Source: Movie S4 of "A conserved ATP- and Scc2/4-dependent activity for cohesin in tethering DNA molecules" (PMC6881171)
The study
The authors purify cohesin, the protein complex needed for sister chromatid cohesion, and its loader Scc2-Scc4 from budding yeast, and use DNA curtains and optical tweezers to test what they do to single DNA molecules in vitro. There are no cells in the film.

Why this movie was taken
It is one of two example films (S4 and S5) of the same quadruple-trap experiment. Two λ-DNA molecules (48.5 kb, about 16 µm) are each held between two trapped beads (4.42 µm across): DNA1 between beads 1 and 2, DNA2 between beads 3 and 4. Beforehand, DNA2 was laid across DNA1, incubated for 60 s with 1 nM cohesin, 2.5 nM Scc2-Scc4 and 1 mM ATP in 50 mM NaCl, moved to 300 mM NaCl, and its beads were returned to the side-by-side arrangement. Beads 3 and 4 (apparently the lower pair; not labelled) are then moved together along x. DNA is stained with SYTOX Orange, shown in green; beads appear as green rings. Confocal imaging in 300 mM NaCl. No clock or scale bar is printed; the frame interval is not stated.

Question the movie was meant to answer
How are the two DNAs arranged after the incubation, and what happens to them when one is moved relative to the other?

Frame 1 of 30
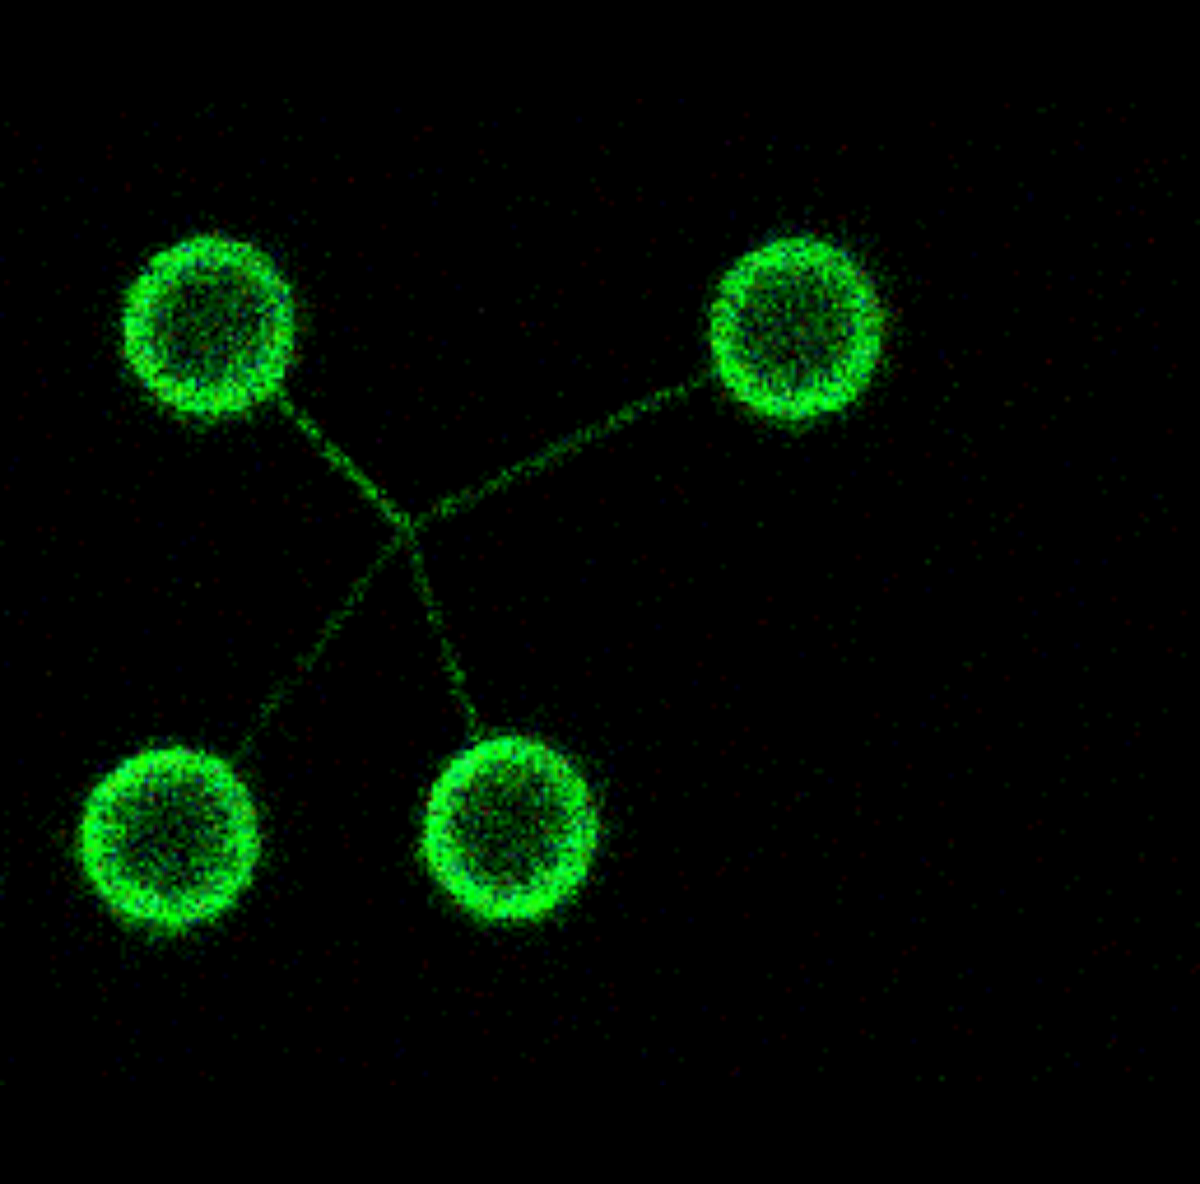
Two λ-DNA molecules are joined at one point, and the bridge is most likely cohesin. Cohesin is a ring-shaped SMC complex (Smc1, Smc3, Scc1 and Scc3) that uses ATP and its loader, Scc2-Scc4, to embrace DNA; in cells it holds sister chromatids together from replication until anaphase. In other work, topologically loaded cohesin withstands high salt while weaker, electrostatic contacts are lost, so a bridge present in 300 mM NaCl is probably a robust one.

Unconnected DNAs would run separately between their own beads. Here DNA1, from the upper beads, bends toward DNA2, and DNA2 bends up to meet it, so four SYTOX Orange-stained arms converge on one junction. The arms are nearly straight, so both molecules are under some tension and the junction is bearing force. It lies off-centre on DNA1, nearer the left bead. Using bead size as a scale, each DNA spans roughly 13-14 µm, short of its full contour length.

Cohesin itself is unlabelled, so its identity and copy number are inferred, and the image alone cannot exclude DNA entanglement. Moving DNA2 along x will test the junction: a fixed bridge should keep its place on both DNAs, a sliding one should shift along them, and a weak one should break.

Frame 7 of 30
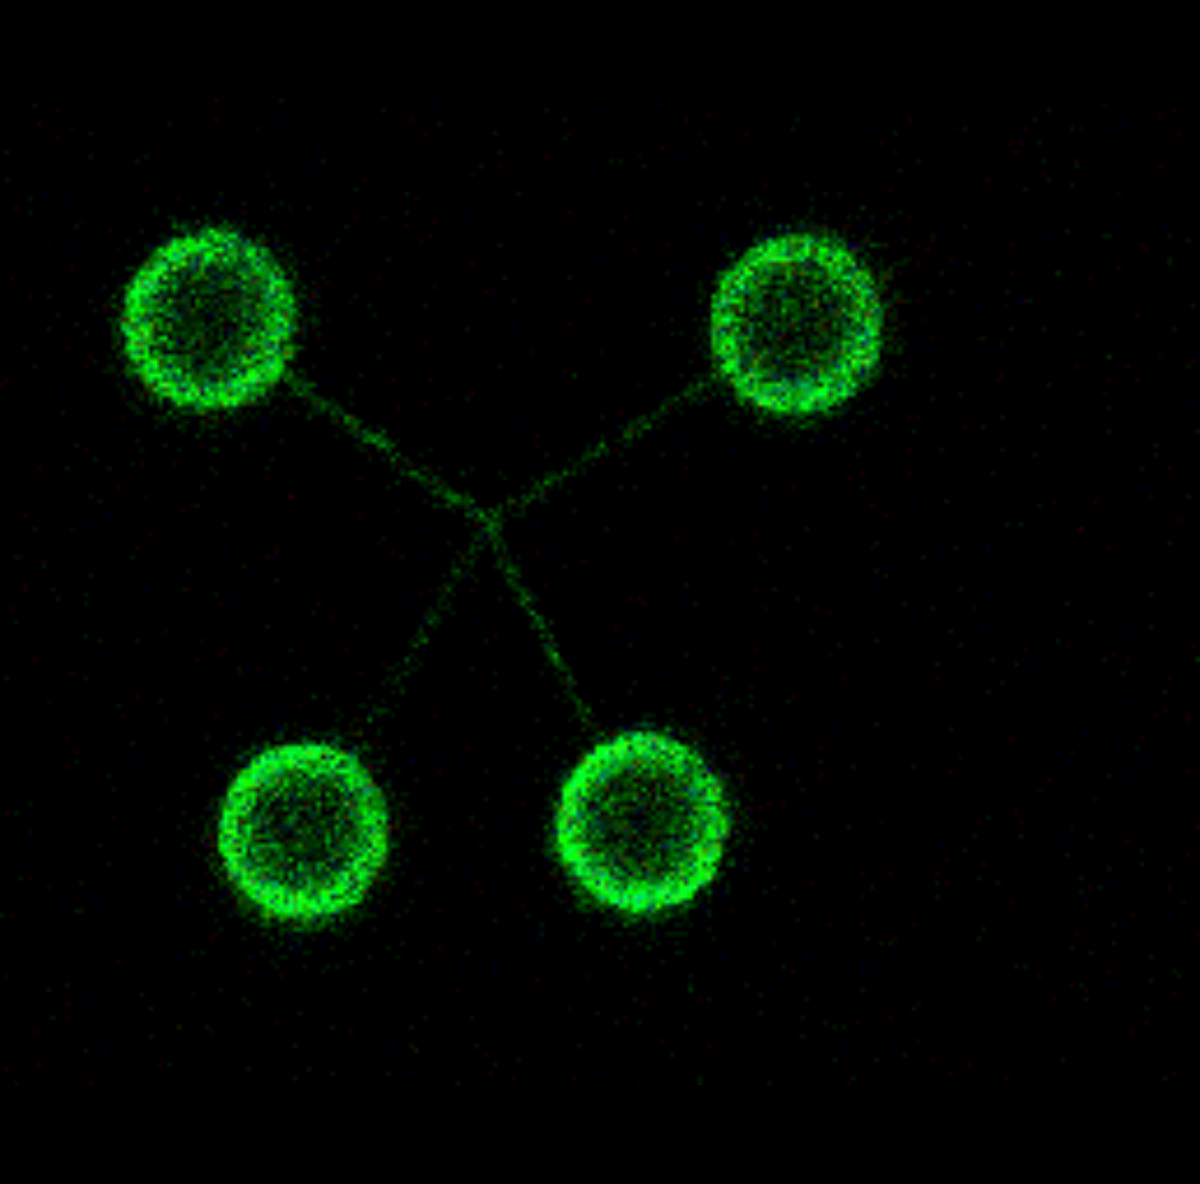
The bridge has slid along DNA1 while still holding both molecules together. DNA2 has been carried about 3.3 µm to the right and the junction has followed by about 2 µm. The arm of DNA1 to its left bead has lengthened from roughly 4.7 to 6.3 µm while the right arm has shortened from about 8.5 to 6.9 µm, leaving the total almost unchanged. A bridge fixed to one DNA site could not do this: at its new place the left arm would be stretched past its contour length and the right one left slack, yet both remain nearly straight.

The junction has also shifted along DNA2, but about a third as far: its right arm gains roughly 0.6 µm and its left arm loses about as much. With the two bead pairs now almost aligned, the bridge sits near the middle of both molecules.

Cohesin probably encircles the DNA loosely enough for uneven tension to push it toward a balanced position, without needing to let go. This would suit a topological embrace better than a fixed DNA contact. Interlinked DNAs could also slide, so entanglement remains possible. The two positions are separate stills, so they give a distance but no sliding speed.

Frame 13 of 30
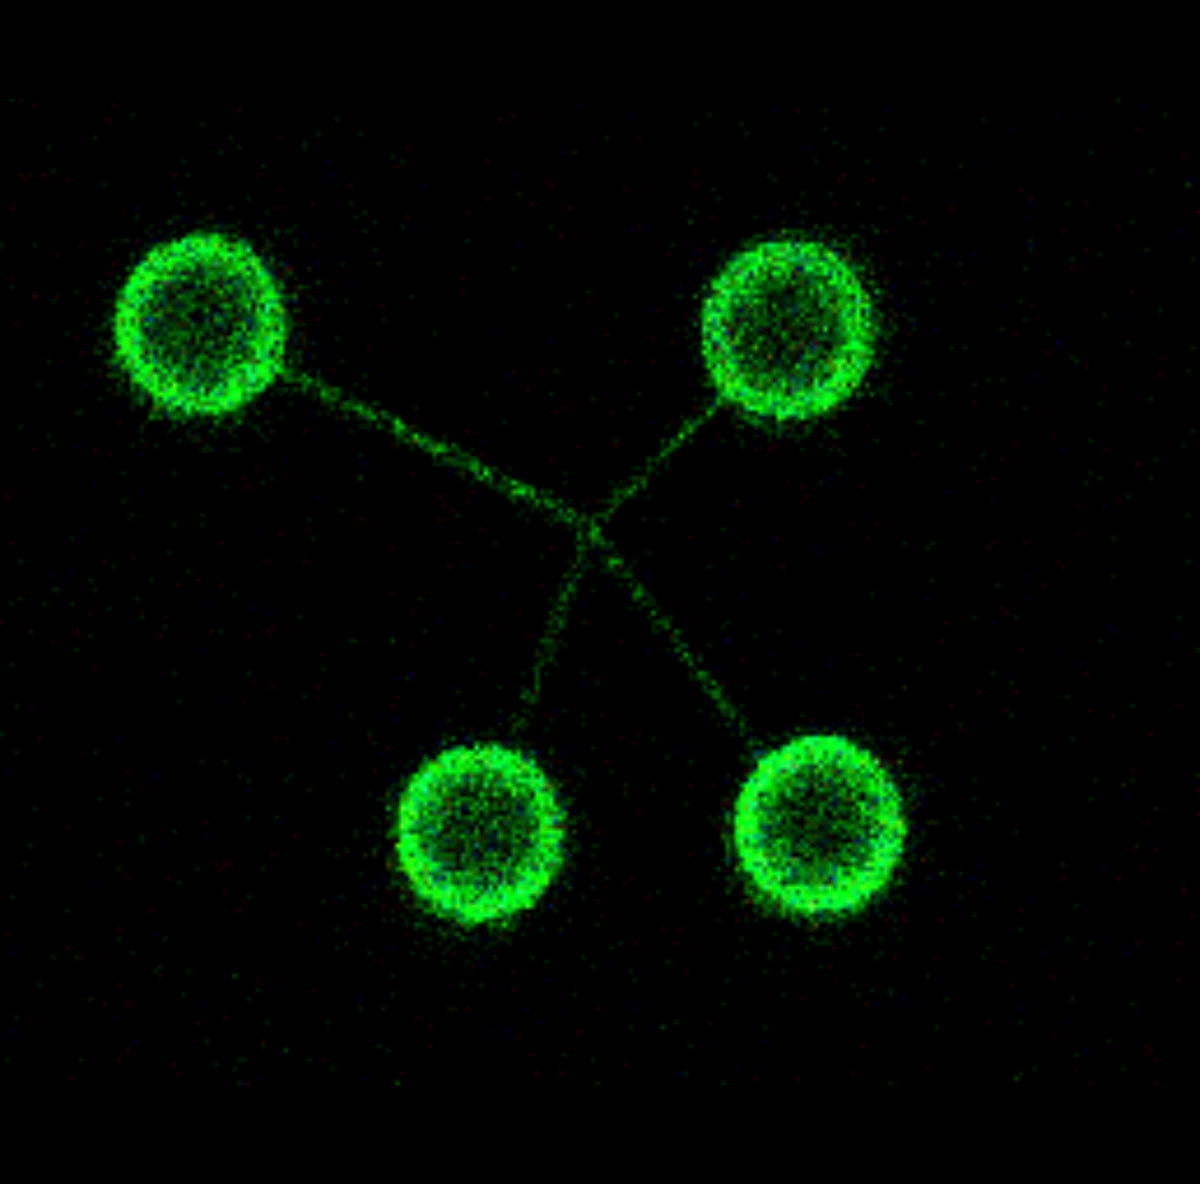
The bridge keeps its hold while slipping further along DNA1, and it has clearly slipped along DNA2 as well. DNA2 has moved about 4.6 µm further right, but the junction has followed by only about 2.8 µm, roughly 60% as far. On DNA1 it has passed the midpoint: the left arm has grown from roughly 6.3 to 8.8 µm while the right arm has shortened from 6.9 to 4.7 µm. On DNA2 the right arm has gained about 0.9 µm and the left has lost about the same. All four arms remain nearly straight.

The balanced position is thus not the middle of DNA1. The junction stays between the two molecules' midpoints, where the tensions of two freely slipping DNAs would cancel; a site fixed since the start would by now need DNA1's left arm stretched to about 1.5 times its contour length. Probably both DNAs run through or past cohesin without being gripped at a fixed site. The DNA pull alone can explain this motion, so it gives no evidence of ATP-driven translocation. Entanglement is still not excluded.

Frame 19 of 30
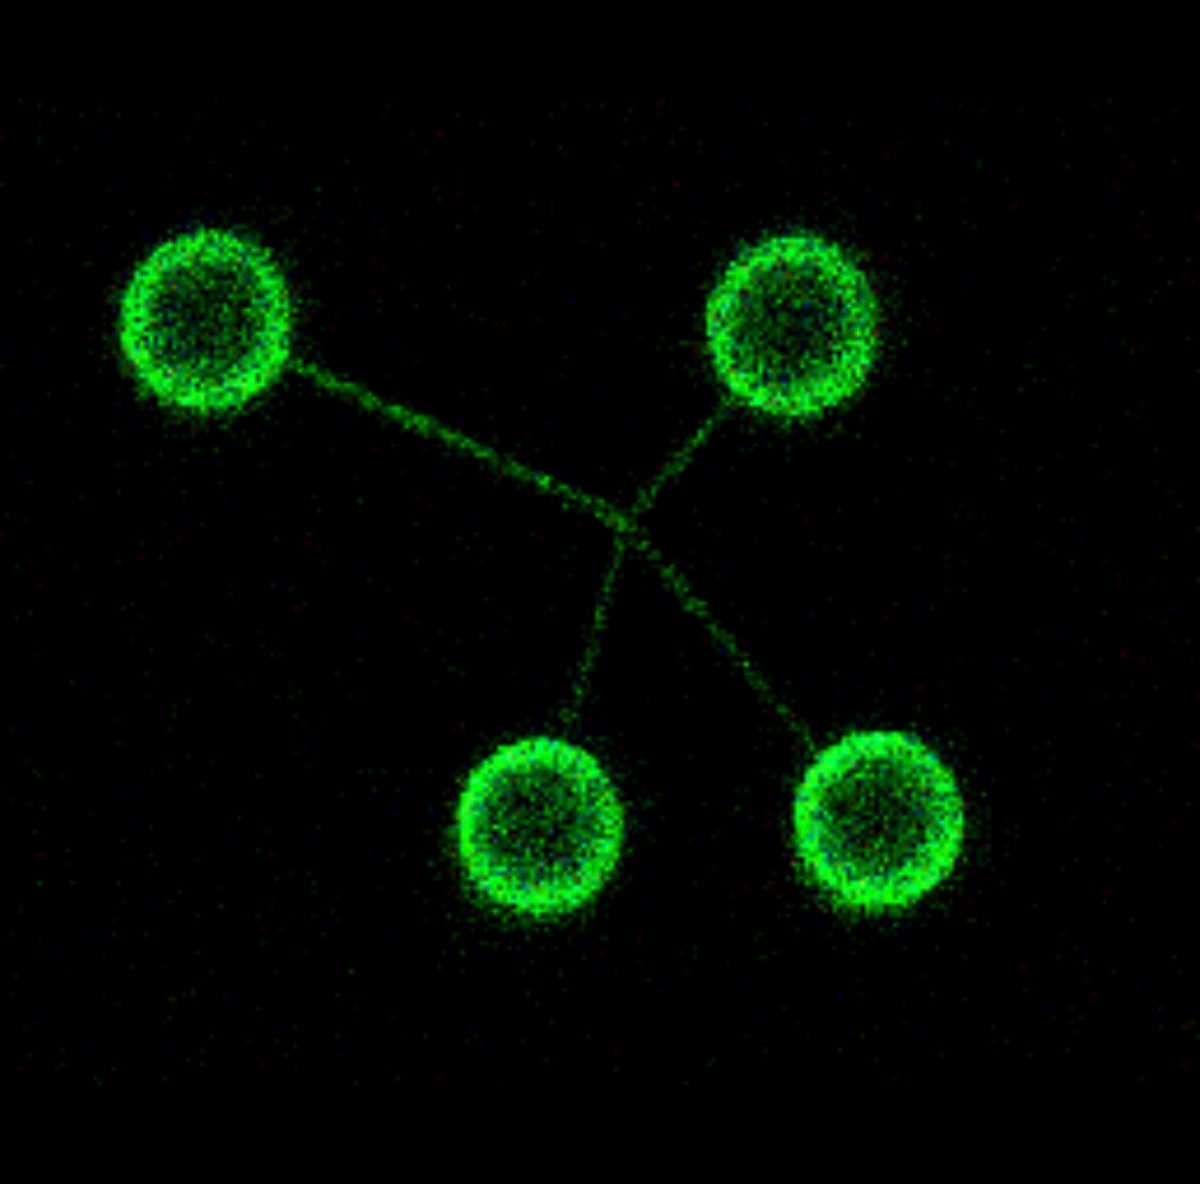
The bridge follows as DNA2 is pulled, and both DNAs continue to slip past it. The displacement is smaller this time, with DNA2 moved about 1.4 µm further right relative to DNA1's beads, and the junction advances correspondingly less, about 0.7 µm. That is again a little over half of DNA2's displacement, close to the share in the previous interval. Its position therefore tracks the imposed pull, which strengthens the case for passive sliding; how fast it got there cannot be read from separate stills.

DNA passes through the junction from both molecules: DNA1's left arm gains about 0.7 µm while its right arm loses about 0.5 µm, and DNA2's right arm gains about 0.4 µm while its left loses about 0.2 µm. The arms stay straight and no slack builds up.

After roughly 9 µm of total DNA2 movement the link has not broken, so cohesin probably remains closed around DNA while sliding. In budding yeast cells, transcription pushes cohesin downstream along genes, apparently without dissociation (PMC4929932); such mobility would allow that without destroying cohesion.

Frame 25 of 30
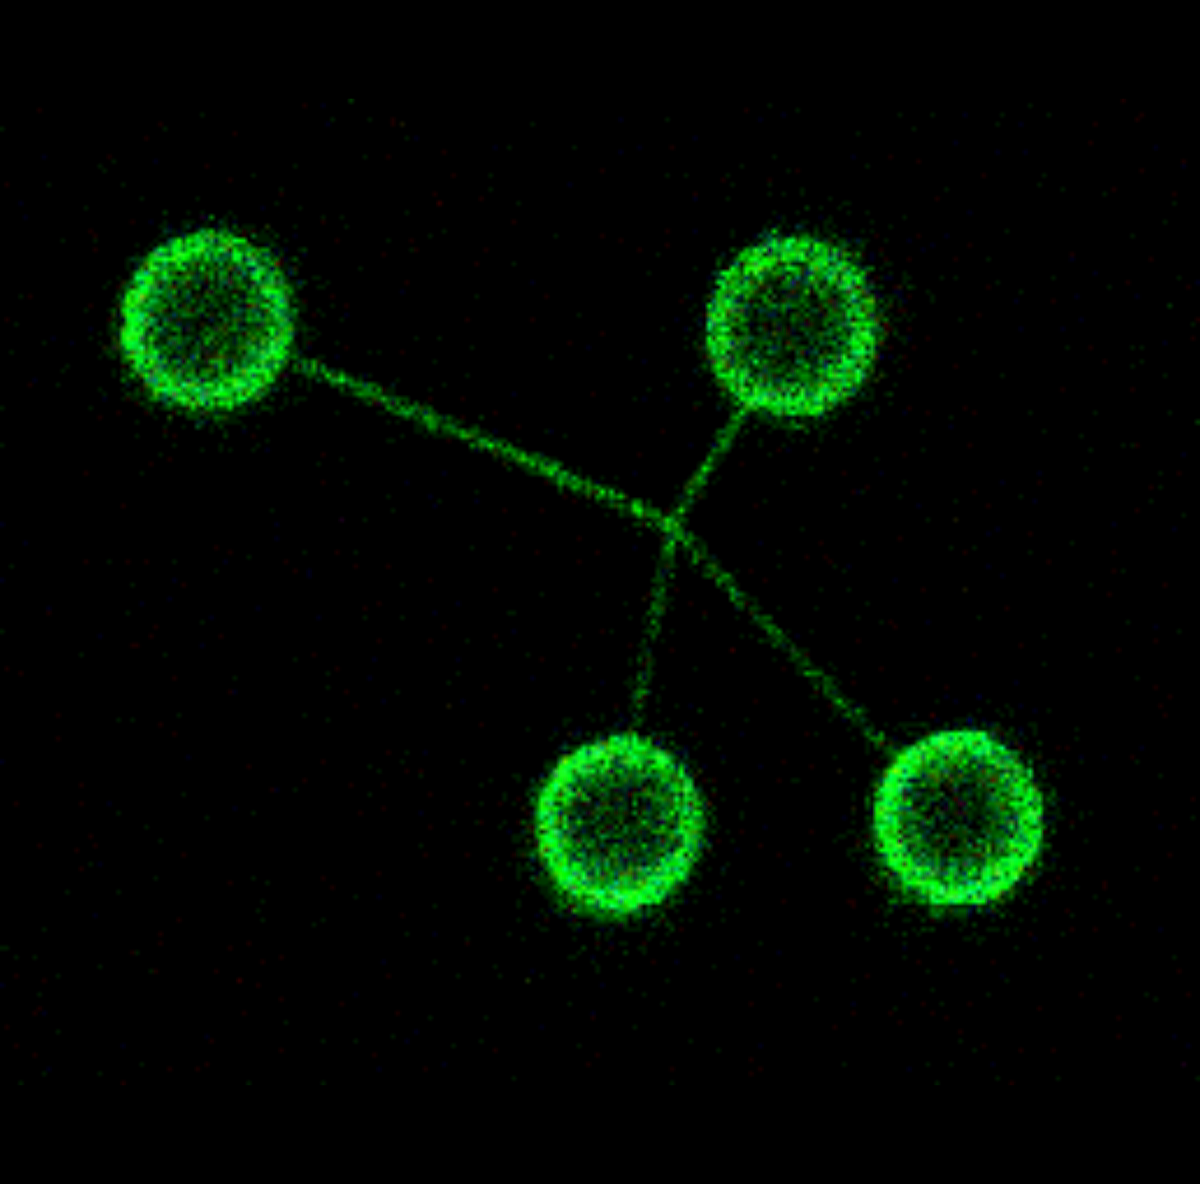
The bridge has slipped further along both DNAs, toward DNA1's right bead, without releasing. DNA2 moves about 2 µm further right and the junction follows by about 1.2 µm, close to the earlier share. DNA1's left arm grows by about 1 µm to 10.5 µm while its right arm shrinks to about 3.5 µm. Since frame 1 the bridge has therefore crossed roughly 40% of DNA1, or nearly 20 kb. On DNA2 the shift is smaller, with the right arm gaining about 0.5 µm and the left losing about 0.3 µm. The link now carries more load, because each molecule has been drawn out by about 5% since the start, to about 14 µm.

The arm directions offer a test of friction. If each DNA slips freely, tension is equal on both sides of the junction, so the two molecules should pull along one line in opposite directions. They do, to within about 1.5 degrees. Cohesin therefore probably offers little resistance and carries load mainly across the link, although a still cannot show drag that has already relaxed. Freely sliding entangled DNAs would balance similarly, so that alternative remains.

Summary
Cohesin, an ATP-dependent SMC ring loaded by Scc2-Scc4, most likely holds these two λ-DNAs together. It is unlabelled, so this is inferred from the shape of the stained DNA. The film holds five still positions, so it gives distances but no sliding speeds. At frame 1 both molecules bend to a single junction, with four straight, tensed arms. As DNA2 is carried about 11.3 µm to the right by frame 25, the junction follows by about 6.8 µm, 60% of the pull. It moves about 2 µm by frame 7, passes the midpoint of DNA1 by frame 13, advances less during the smaller pull to frame 19, and nears DNA1's right bead by frame 25. It travels from roughly 35% to 75% of the way along DNA1 (about 20 kb), and less far along DNA2 (about 8 kb). No arm slackens and the link does not break, while both DNAs are stretched by about 5%. At every position the junction lies within about 0.1 µm, along the pull, of where two freely slipping DNAs would balance. The bridge therefore slides passively, with no sign of ATP-driven motion.

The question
The movie answers the mechanical part clearly. After incubation the DNAs are joined at one point (frame 1), and when DNA2 moves, that point slides along both molecules instead of staying fixed or breaking (frames 7, 13, 19 and 25). Sliding is clearest on DNA1, whose left arm grows from about 4.7 to 10.5 µm while its right arm shortens from about 8.5 to 3.5 µm. A fixed link would have stayed on the left half of DNA1. In the companion film (S5) the junction moves left as DNA2 is moved left, so sliding is not tied to one direction.

It answers the molecular part only partly. Sliding in 300 mM NaCl fits topological embrace by cohesin, but hooked DNAs would look and slide much the same here. In the pulling film (S6) one end of what appears to be DNA2 hangs free, yet is not pulled out of the junction as the link travels back and forth along DNA1. A simple hook would probably lose it, but that is a different pair. How cohesin would hold two duplexes is also open: fission yeast cohesin captured a second DNA topologically only when it was single-stranded (PMC5786502). A control without cohesin, or cleavage of Scc1, is needed.

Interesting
1. *Unequal tension.* Force balance from the arm angles suggests DNA1 carries about 1.4 to 1.6 times DNA2's tension at all five positions. The bridge could then transmit load without equalising tension between molecules. However, the two DNAs have nearly equal spans, and DNA1 stains about twice as brightly, probably too much for so small a tension difference to explain. DNA1 could be a doubled tether, or DNA2 partly out of focus. Tentative; trap force readings would test it.

2. *The junction stays compact.* Upper and lower arms meet within about 0.2 µm, and the DNAs never visibly zip together or form a second bridge, even as kilobases pass through. This could mean a single cohesin, or several pushed together by the moving DNA. Copy number is unknown; fluorescent cohesin and photobleaching steps would count it.

3. *No growing loop is apparent.* The summed arms lengthen slightly, from about 13.2 to 14 µm on DNA1 and 13.1 to 13.7 µm on DNA2, as the bead geometry requires. Bead positions largely set these spans, so they alone cannot exclude a loop. But a loop growing on one DNA should progressively raise its tension over the other's, and that ratio does not rise overall. A small constant loop would be missed, and tension or lack of ATP (its presence during imaging is not stated) could suppress extrusion. Fairly sure for a growing loop of several kilobases on one DNA; repeating this with slack DNA, with and without ATP, would test it.

